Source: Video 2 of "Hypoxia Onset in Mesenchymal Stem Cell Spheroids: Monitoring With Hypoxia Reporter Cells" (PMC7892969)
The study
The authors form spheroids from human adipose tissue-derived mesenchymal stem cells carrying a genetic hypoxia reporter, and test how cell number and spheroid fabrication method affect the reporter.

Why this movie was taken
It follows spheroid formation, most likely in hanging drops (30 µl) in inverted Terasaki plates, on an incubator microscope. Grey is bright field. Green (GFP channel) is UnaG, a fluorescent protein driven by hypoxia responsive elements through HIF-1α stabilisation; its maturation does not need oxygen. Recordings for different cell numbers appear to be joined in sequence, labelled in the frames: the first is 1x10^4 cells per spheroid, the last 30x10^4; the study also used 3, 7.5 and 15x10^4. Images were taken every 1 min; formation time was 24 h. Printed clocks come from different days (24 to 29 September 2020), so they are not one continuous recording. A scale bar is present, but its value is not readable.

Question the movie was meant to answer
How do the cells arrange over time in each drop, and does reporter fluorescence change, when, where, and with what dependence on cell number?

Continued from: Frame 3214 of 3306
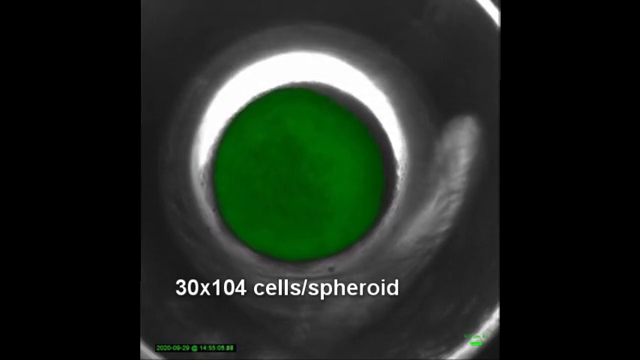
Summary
Mesenchymal stem cells in drops without a firm surface adhere, contract and become compact tissue; higher cell number raises local oxygen demand. With 10,000 cells, separate clumps fused within about 13.5 h, then thickened and tipped, losing about a fifth of their projected area. Larger populations retracted more like linked sheets, curling, turning and rounding, probably through actomyosin tension and tissue surface tension. HIF-1α-driven UnaG should appear where oxygen consumption outpaces diffusion, after a delay for synthesis.

No UnaG was evident with 10,000 or 30,000 cells through about 18 h. With 75,000, it appeared at about 10.8 h (02:04), after most compaction, peaked near 05:04, then faded almost completely by 12:40. With 150,000, it appeared at about 6.4 h (20:03), before rounding, and was still present nearly 16 h later. With 300,000, it appeared at about 2.4 h (21:55), became widespread over the next hour or so and filled most of the tissue by 08:56. It persisted at 14:55, when the tissue was a smooth, nearly round body.

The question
The movie answers this partly. It clearly shows cells gathering into aggregates (frames 1 to 540, 680 to 1219, 1338 to 1723, 2010 to 2593 and 2633 to 3214). It also shows UnaG appearing earlier, over larger areas and for longer with more cells: absent through frames 540 and 1219, transient in frames 1663 to 1981, and lasting in frames 2204 to 2593 and 2707 to 3214. Signal usually began in the interior, leaving a negative outer layer. However, each number is one drop, recorded on different dates, with unknown time before imaging, images about 12 minutes apart and a 3 h gap in the 150,000-cell drop. Bright transmitted light and an apparent display threshold may hide weak signal, and rolling distorts shell width. In another movie of the same paper with the same labelled cell numbers, UnaG appears at roughly 7 to 9 h with 30,000, 75,000 and 150,000 cells alike, and almost none is displayed with 300,000. The trend here therefore may depend on the drop method or the display. A strict dose response or oxygen penetration depth cannot be measured.

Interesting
1. The 75,000-cell spheroid lost UnaG while staying intact (frames 1765 to 1981). Its cells may have lowered respiration or curbed HIF-1α through feedback; photobleaching, bilirubin loss, core death or light absorption are alternatives. In other work, blue light switches UnaG off by oxidising its bilirubin, oxygen speeds this, and fresh bilirubin restores the signal [PMC6959352]. The fading is clear, its cause uncertain. Oxygen microsensors, added bilirubin, viability staining and reduced illumination would help separate these.

2. Tissues changed shape or turned between consecutive images about 11 to 12 minutes apart (frames 433 to 439, 2297 to 2325 and 2725 to 2779). Stored contractile tension may have been released when an attachment gave way, or the tissue may have rolled as its balance changed. I am fairly confident the tissue moved, less so that tension drove it; drop flow could contribute. Blebbistatin, tracer beads and side-view imaging would test this.

3. In the 300,000-cell tissue, UnaG first formed an arc around a negative middle (frames 2719 to 2755) while the tissue was probably turning, and at 14:55 the interior was dimmer than one flank. Folding may set where hypoxia starts, and the core may be too starved to make reporter. The other movie also shows reporting rings around dark centres with 75,000 and 150,000 cells. Confidence is low, because thick tissue hides deep fluorescence. Cleared sections stained for pimonidazole, HIF-1α and cell death would tell.

